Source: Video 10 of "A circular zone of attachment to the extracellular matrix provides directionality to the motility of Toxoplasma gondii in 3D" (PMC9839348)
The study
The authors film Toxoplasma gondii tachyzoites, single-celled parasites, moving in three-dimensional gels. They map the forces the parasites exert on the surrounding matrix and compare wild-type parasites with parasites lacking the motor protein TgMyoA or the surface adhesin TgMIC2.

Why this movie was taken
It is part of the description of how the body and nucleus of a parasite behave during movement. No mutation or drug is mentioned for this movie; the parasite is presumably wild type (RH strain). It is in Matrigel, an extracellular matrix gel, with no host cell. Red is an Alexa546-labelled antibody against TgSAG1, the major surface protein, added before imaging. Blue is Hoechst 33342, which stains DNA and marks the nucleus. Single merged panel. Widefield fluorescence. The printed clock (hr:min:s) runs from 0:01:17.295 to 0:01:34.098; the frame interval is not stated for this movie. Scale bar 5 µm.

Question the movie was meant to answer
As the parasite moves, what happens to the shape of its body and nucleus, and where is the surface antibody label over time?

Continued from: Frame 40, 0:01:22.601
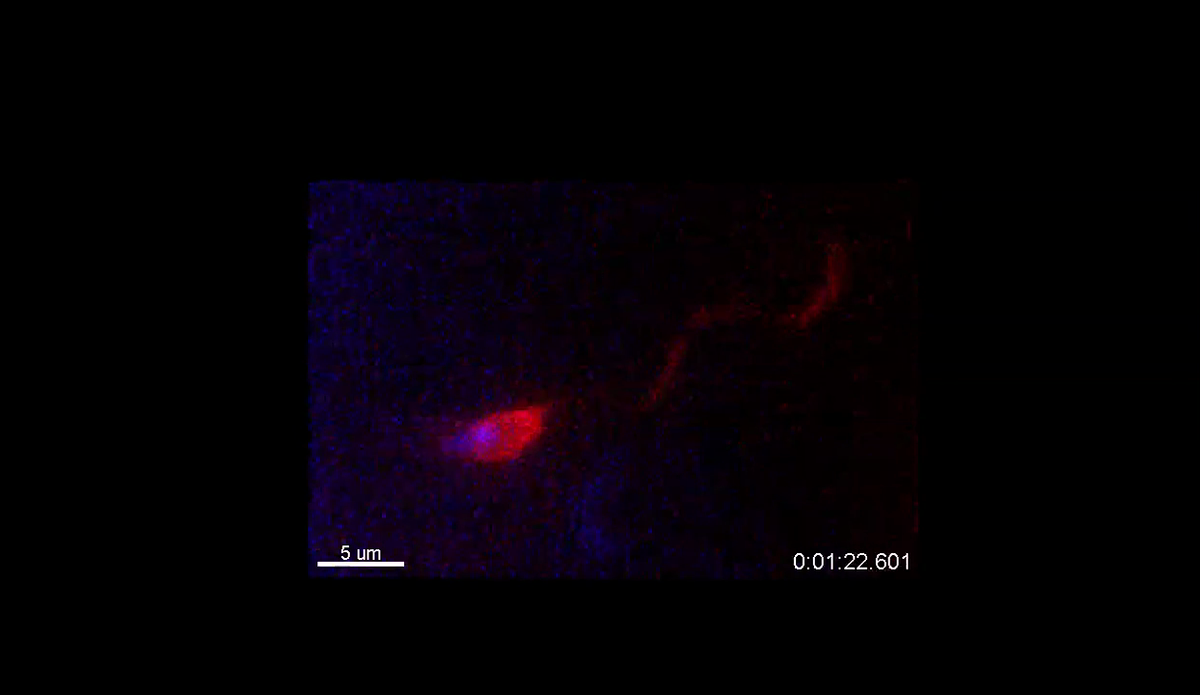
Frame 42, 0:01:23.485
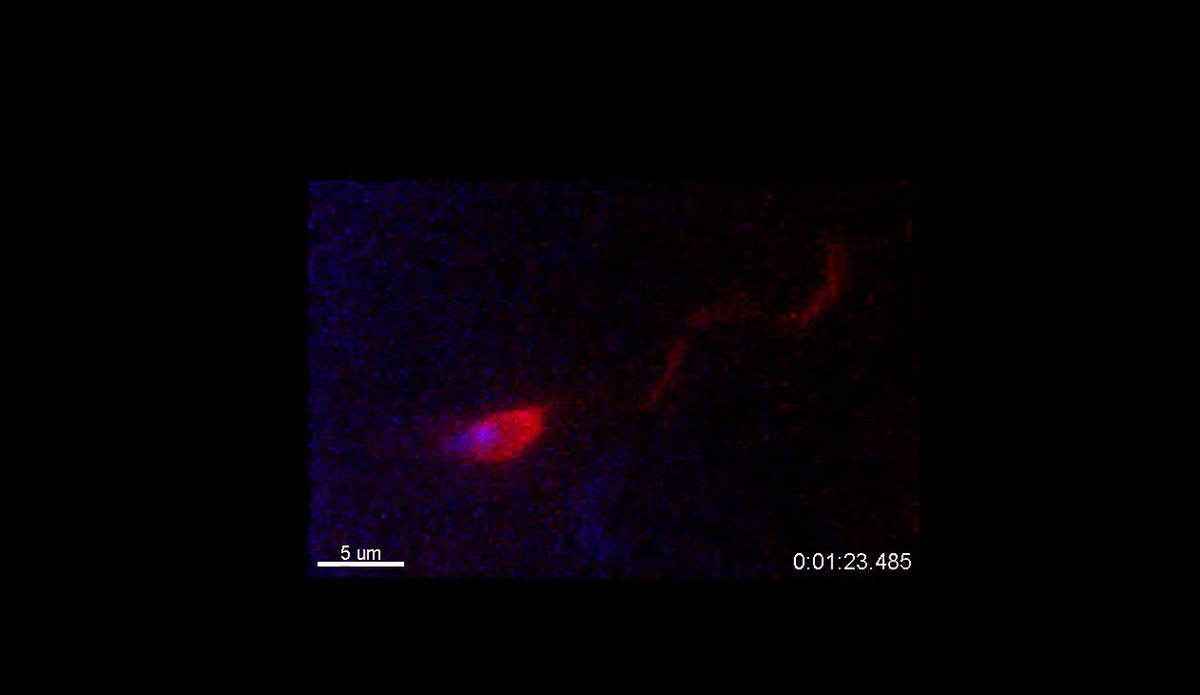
The tachyzoite gives no new evidence of movement or rest over this 0.9 s clock step. The bright nuclear mass, its dim forward extension, the TgSAG1-rich posterior and the gap to the older trail all keep their places, and most of the background grain persists, so the last exposure has been carried over. A stall would be expected if the nucleus had jammed at a narrow point, but a held picture cannot show one.

No Hoechst signal has visibly shifted from the bright mass into the extension, so the squeezing idea is neither strengthened nor weakened. TgSAG1 label likewise stays behind the dim leading part of the nucleus, and the faint posterior point gives no new sign of rearward transport or shedding.

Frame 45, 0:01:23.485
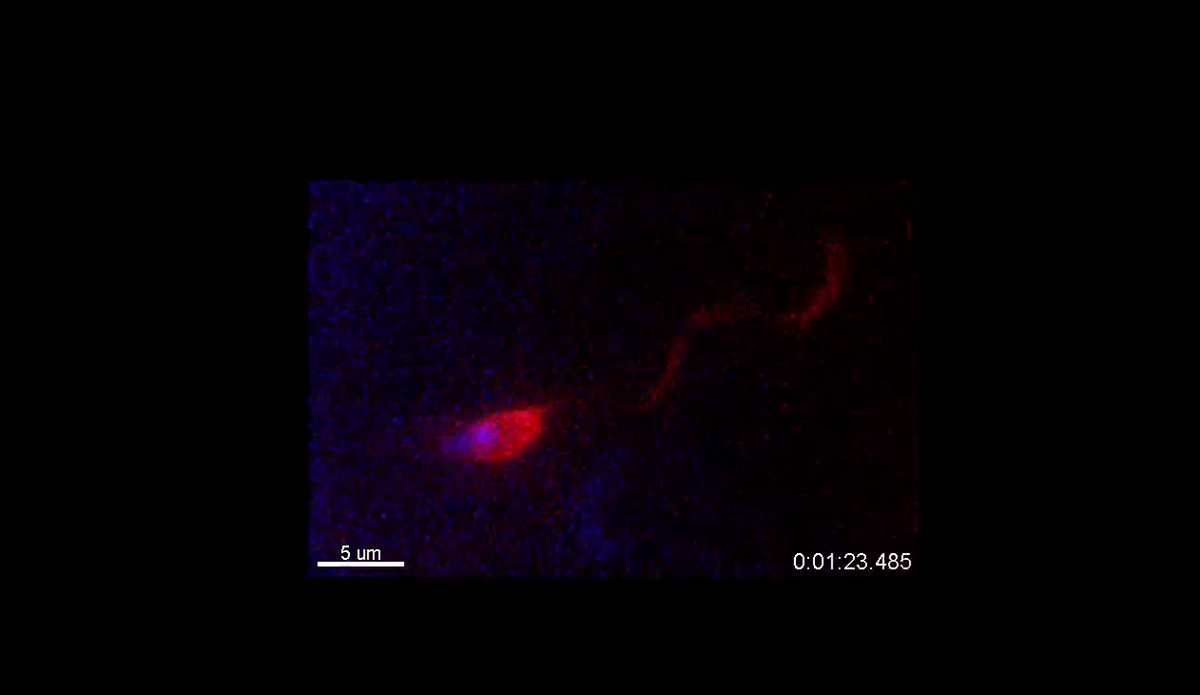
The tachyzoite gives no new evidence of movement or rest, because the clock still reads 0:01:23.485 and this is the same moment held on screen. The bright nuclear mass, its dim forward extension, the TgSAG1-rich posterior with its faint point, and the older trail all keep their places and shapes.

This adds nothing for or against a nucleus jammed at a narrow point, and the extension still rests on a single exposure. On the next real advance, a squeezed nucleus should show more Hoechst signal ahead of a narrowing that stays fixed in the gel, with TgSAG1 label held behind it, whereas a rolled or refocused cell need show neither.

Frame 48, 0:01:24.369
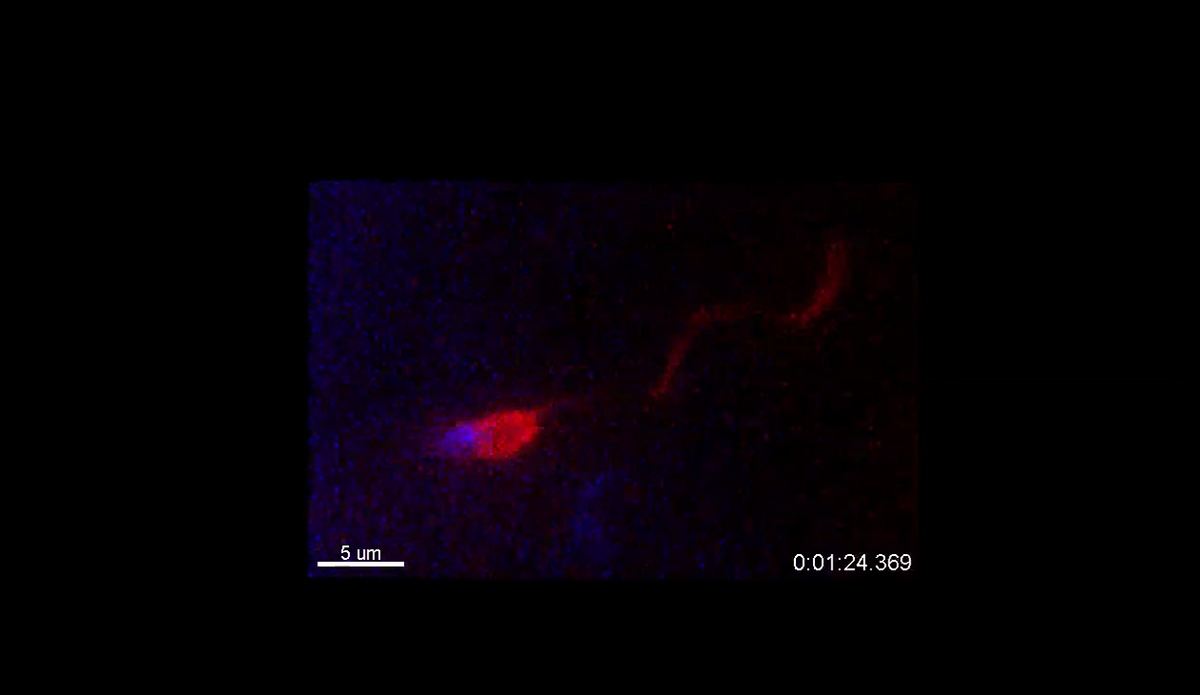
The nucleus is now moving forward relative to the rest of the parasite. Its Hoechst signal advances about 1 µm, while the labelled rear advances only about 0.3 µm, so the spacing between nucleus and rear grows from about 3.6 to 4.4 µm. The front edge of the strong TgSAG1 label barely moves in the gel, and the bright nuclear mass goes from overlapping the labelled zone to lying mostly ahead of it.

This is close to what I predicted for a nucleus passing a narrow point fixed in the matrix, with antibody-bound surface protein held behind it, so the squeezing idea gains support. The nucleus is probably being pulled or pushed through faster than the rear follows. No waist is resolved in the labelled outline, however, and a roll or focus change could contribute.

A faint strand of TgSAG1 label now leaves the posterior point toward the older trail. Faint label already bridged this gap in the first exposures, so the strand is probably a newly uncovered part of one weak trail; it fits continued shedding but does not show its rate.

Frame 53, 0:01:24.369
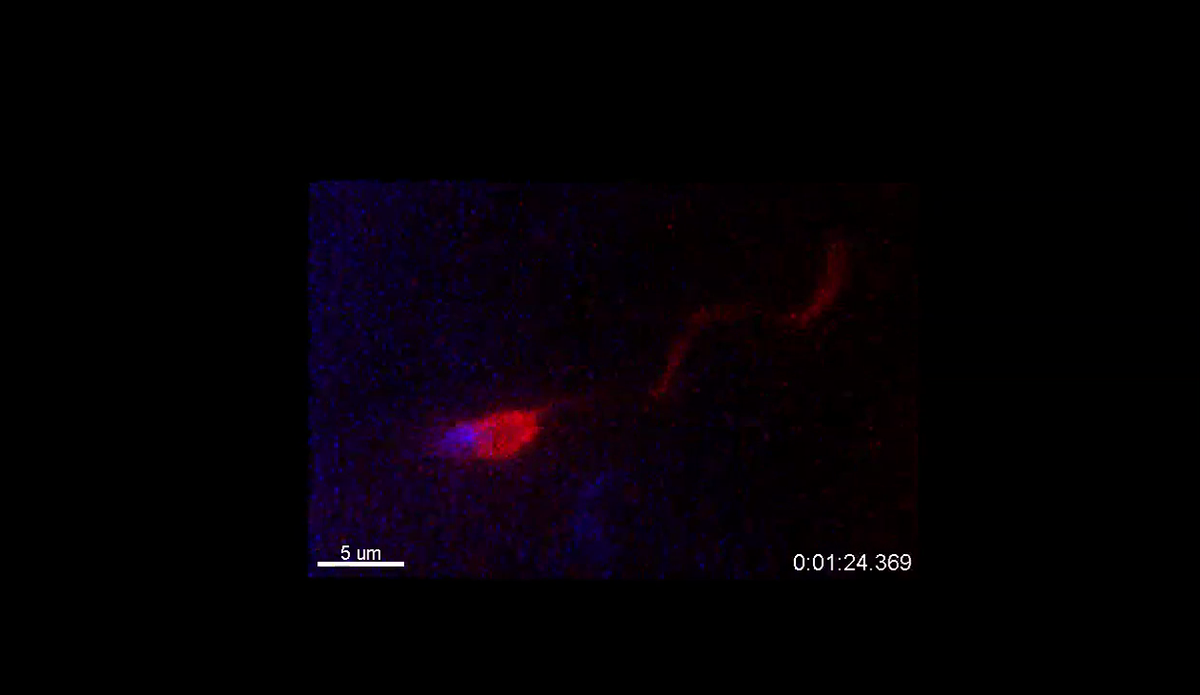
The tachyzoite gives no new evidence of movement or rest, because the clock still reads 0:01:24.369 and this is the same moment held on screen. The nucleus stays mostly ahead of the strong TgSAG1 label, and the faint strand behind the cell neither lengthens nor detaches.

The forward shift of the nucleus within the body, and the strand itself, therefore still rest on one exposure. Later advances should separate the explanations. If the nucleus has been squeezed past a narrow point, it should regain a rounder shape ahead of it, while the labelled surface narrows as the rear is drawn through the same place in the gel. If the curved cell has merely rolled or changed focus, the old spacing between nucleus and rear could return without any narrowing fixed in the matrix.

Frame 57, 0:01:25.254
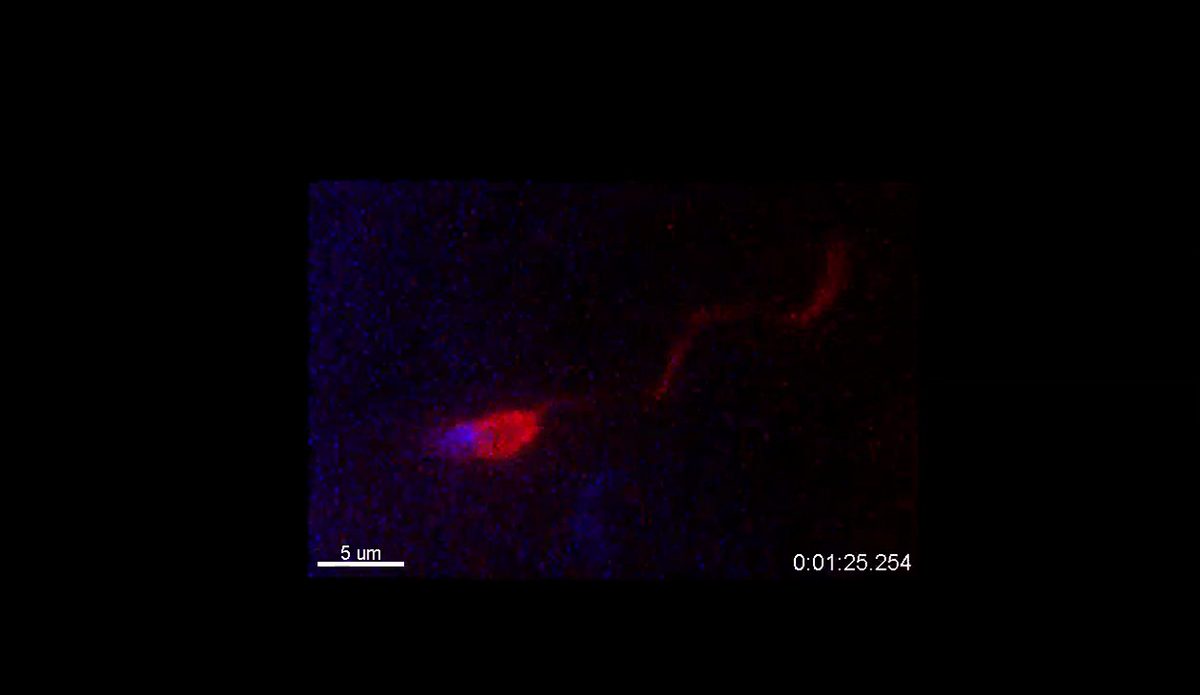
The tachyzoite gives no new evidence of movement or rest over this 0.9 s clock step. The rear, the nucleus and the older trail all keep their places, and most of the background grain persists, so this is the last exposure carried over rather than a stall of the motor. The nucleus's last shift therefore took about 1.8 s, roughly 0.5 µm/s against somewhat under 0.2 µm/s for the rear, so the cell was lengthening or rearranging internally and not simply sliding as a rigid body.

The nucleus still lies mostly ahead of the strong TgSAG1 label, with no rounding up in front and no waist at the boundary, so squeezing through a fixed narrow point remains plausible but untested. The faint strand behind the cell is still attached. Neither counts as a second observation.

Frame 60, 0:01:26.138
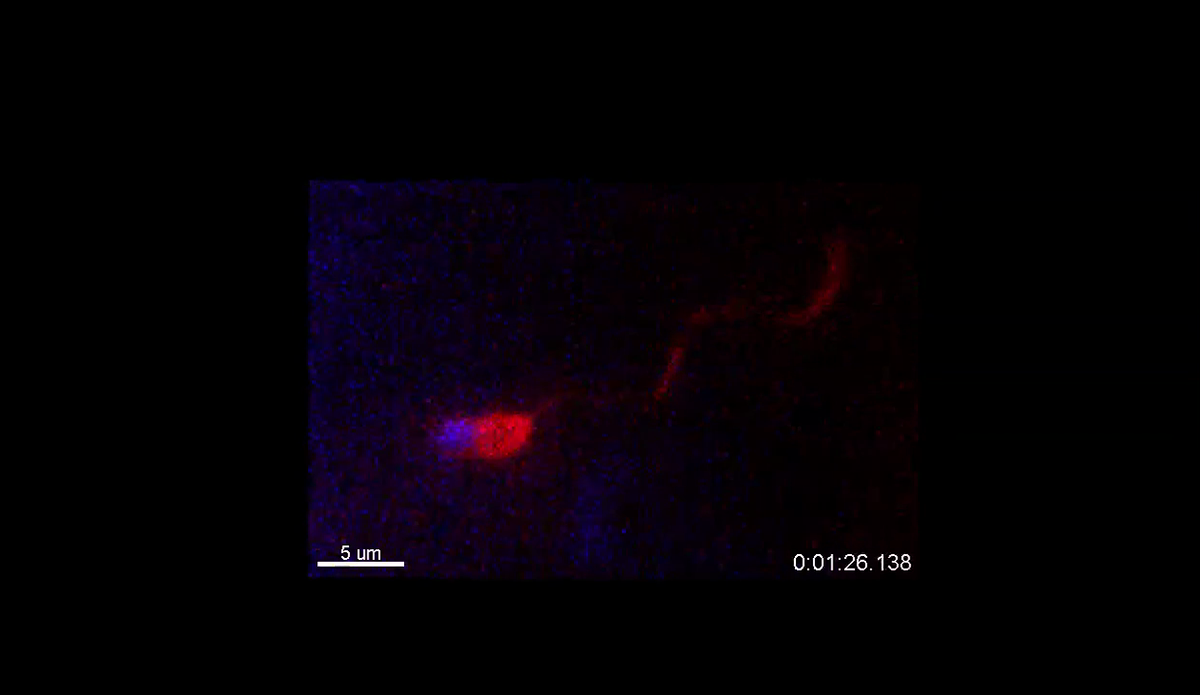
The nucleus now sits as a more compact mass ahead of the strong TgSAG1 label, and its dim, tapered front has become blunter. At half brightness it has widened from about 1.1 to 1.5 µm, close to its proportions before it was drawn out. This fits a nucleus rounding up after squeezing through a narrow point, as I had predicted. The nucleus and labelled rear each advance about 0.4-0.5 µm, but the front edge of the strong label stays almost fixed in the gel, so the labelled zone shortens from behind by about 0.5 µm. The antibody-bound surface is therefore probably being held back while the body slides through it.

No sharp waist separates nucleus from rear, and the labelled surface has not narrowed there. The body has kept turning, its long axis now about 30° from its starting direction, so rolling or refocusing of the curved cell could explain part of the nuclear change.

The faint strand still joins the rear and points toward the older trail, now in a fresh exposure, which fits continued shedding.

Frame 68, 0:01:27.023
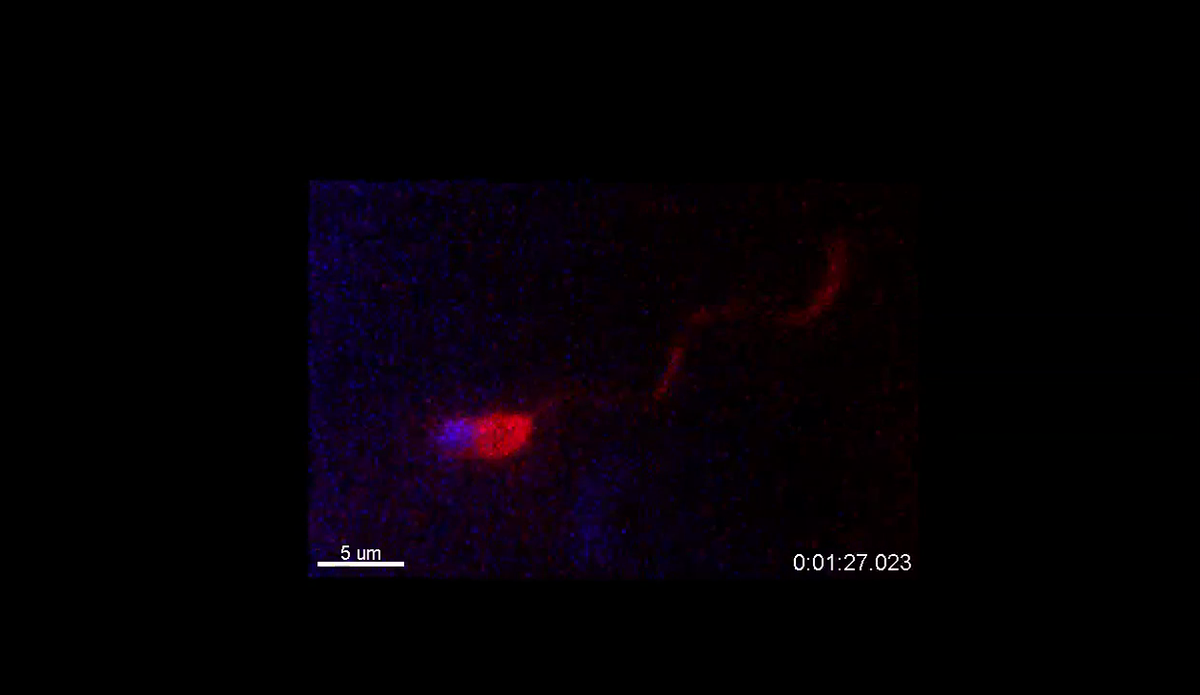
The tachyzoite gives no new evidence of movement or rest over this 0.9 s clock step. The nucleus, the TgSAG1-rich rear, the faint strand and the older trail all keep their places, and nearly all the background grain persists, so the last exposure has been carried over. It does not show a motor that has stalled or adhesins that have lost their grip.

The nucleus stays compact ahead of the strong TgSAG1 label, but this is not a second observation of its rounding up, so recovery from squeezing is no better supported than before. The front edge of the strong label also stays put, which cannot count as further evidence that the matrix is holding the surface back. The next real advance should show whether that edge remains fixed in the gel as the rear closes on it.

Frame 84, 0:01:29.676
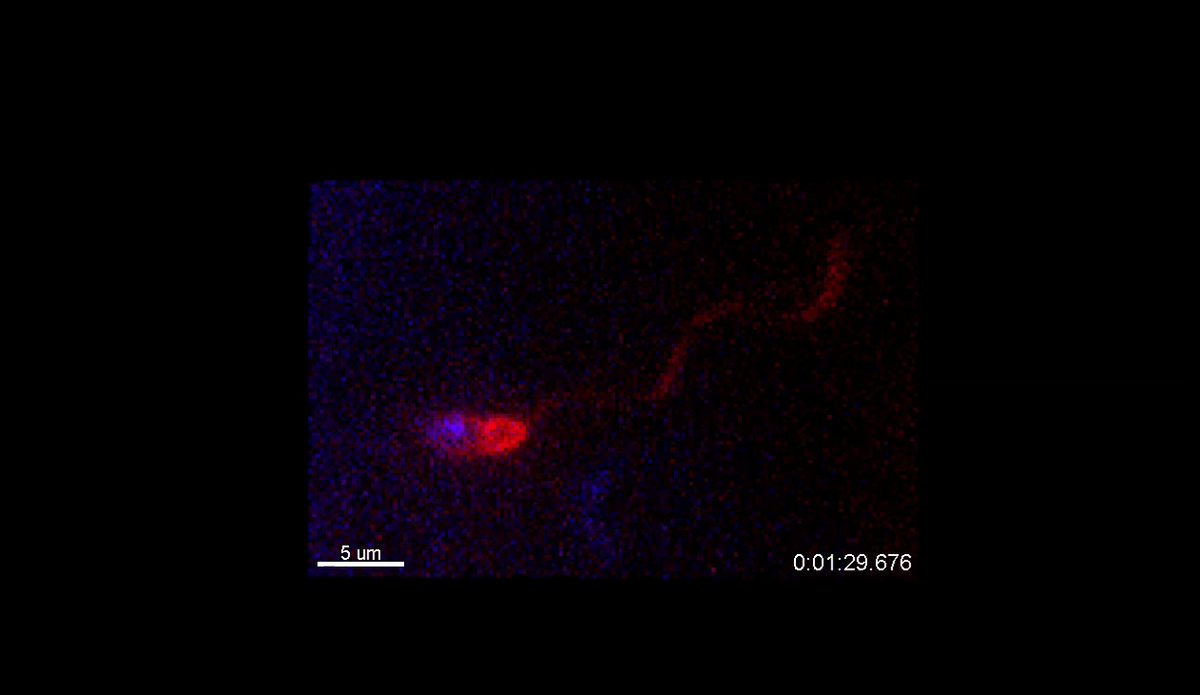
The parasite has slowed, and its nucleus and antibody-rich rear now move together. Across the two exposures since the nucleus became compact, about 3.5 s, each shifts only about 0.3 µm, near 0.1 µm/s against the earlier 0.2-0.3, and the spacing between them stays at 4.2-4.3 µm. The nucleus is therefore no longer drawing away from the rear, and much of its small shift is sideways as the body turns a few more degrees. The front edge of the strong TgSAG1 label does not advance, so the labelled zone becomes a shorter, rounder posterior cap with a dimmer stretch between it and the nucleus. This fits surface label being held back while the body slides forward, although the change comes with a sharper picture that also exaggerates the boundary.

The brightest DNA is a small compact spot with a dim front still ahead of it, but fine detail within the nucleus is noisy here. Without a resolved waist, recovery from squeezing remains only plausible.

Faint TgSAG1 label can be followed almost continuously from the posterior end to the older trail. This supports shedding throughout the recent path.

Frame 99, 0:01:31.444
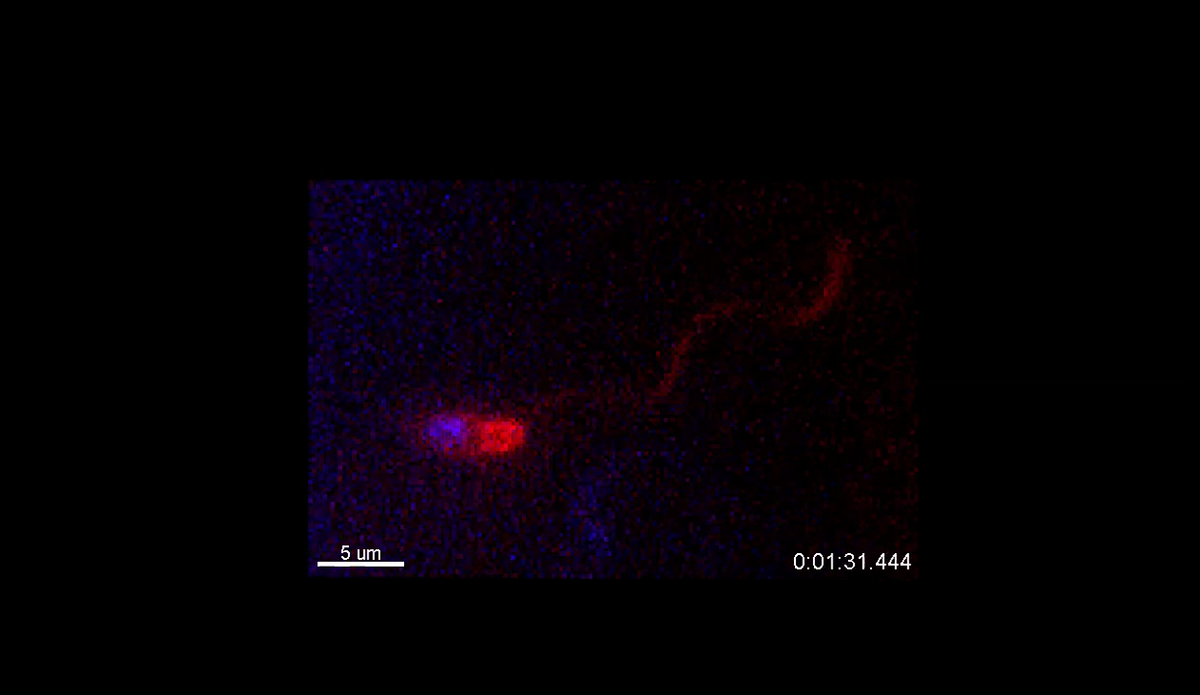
The nucleus keeps its size and place ahead of the labelled rear while the parasite creeps forward. Strong Hoechst signal, a small spot in the last exposure, again fills a mass about 2 µm long, but that length was already present one exposure before the spot, and with the grain smoothed out the nuclear length and total DNA signal hardly change. The small spot was therefore probably noise or a brief focus change, and this is not new evidence of a nucleus regaining its shape after squeezing. The compact nucleus is consistent with recovery but does not strengthen that reading.

The nucleus's centre moves about 0.3 µm and the posterior end only about 0.1-0.2 µm in 1.8 s, near or below 0.1 µm/s for the rear, so the cell is still slow. The front edge of strong TgSAG1 label again stays fixed in the gel, and the posterior cap shortens only slightly. Nucleus and cap look like two lobes, but dim surface label bridges them at nearly full body width, so a true constriction remains unproven. The faint shed strand persists without clear change.

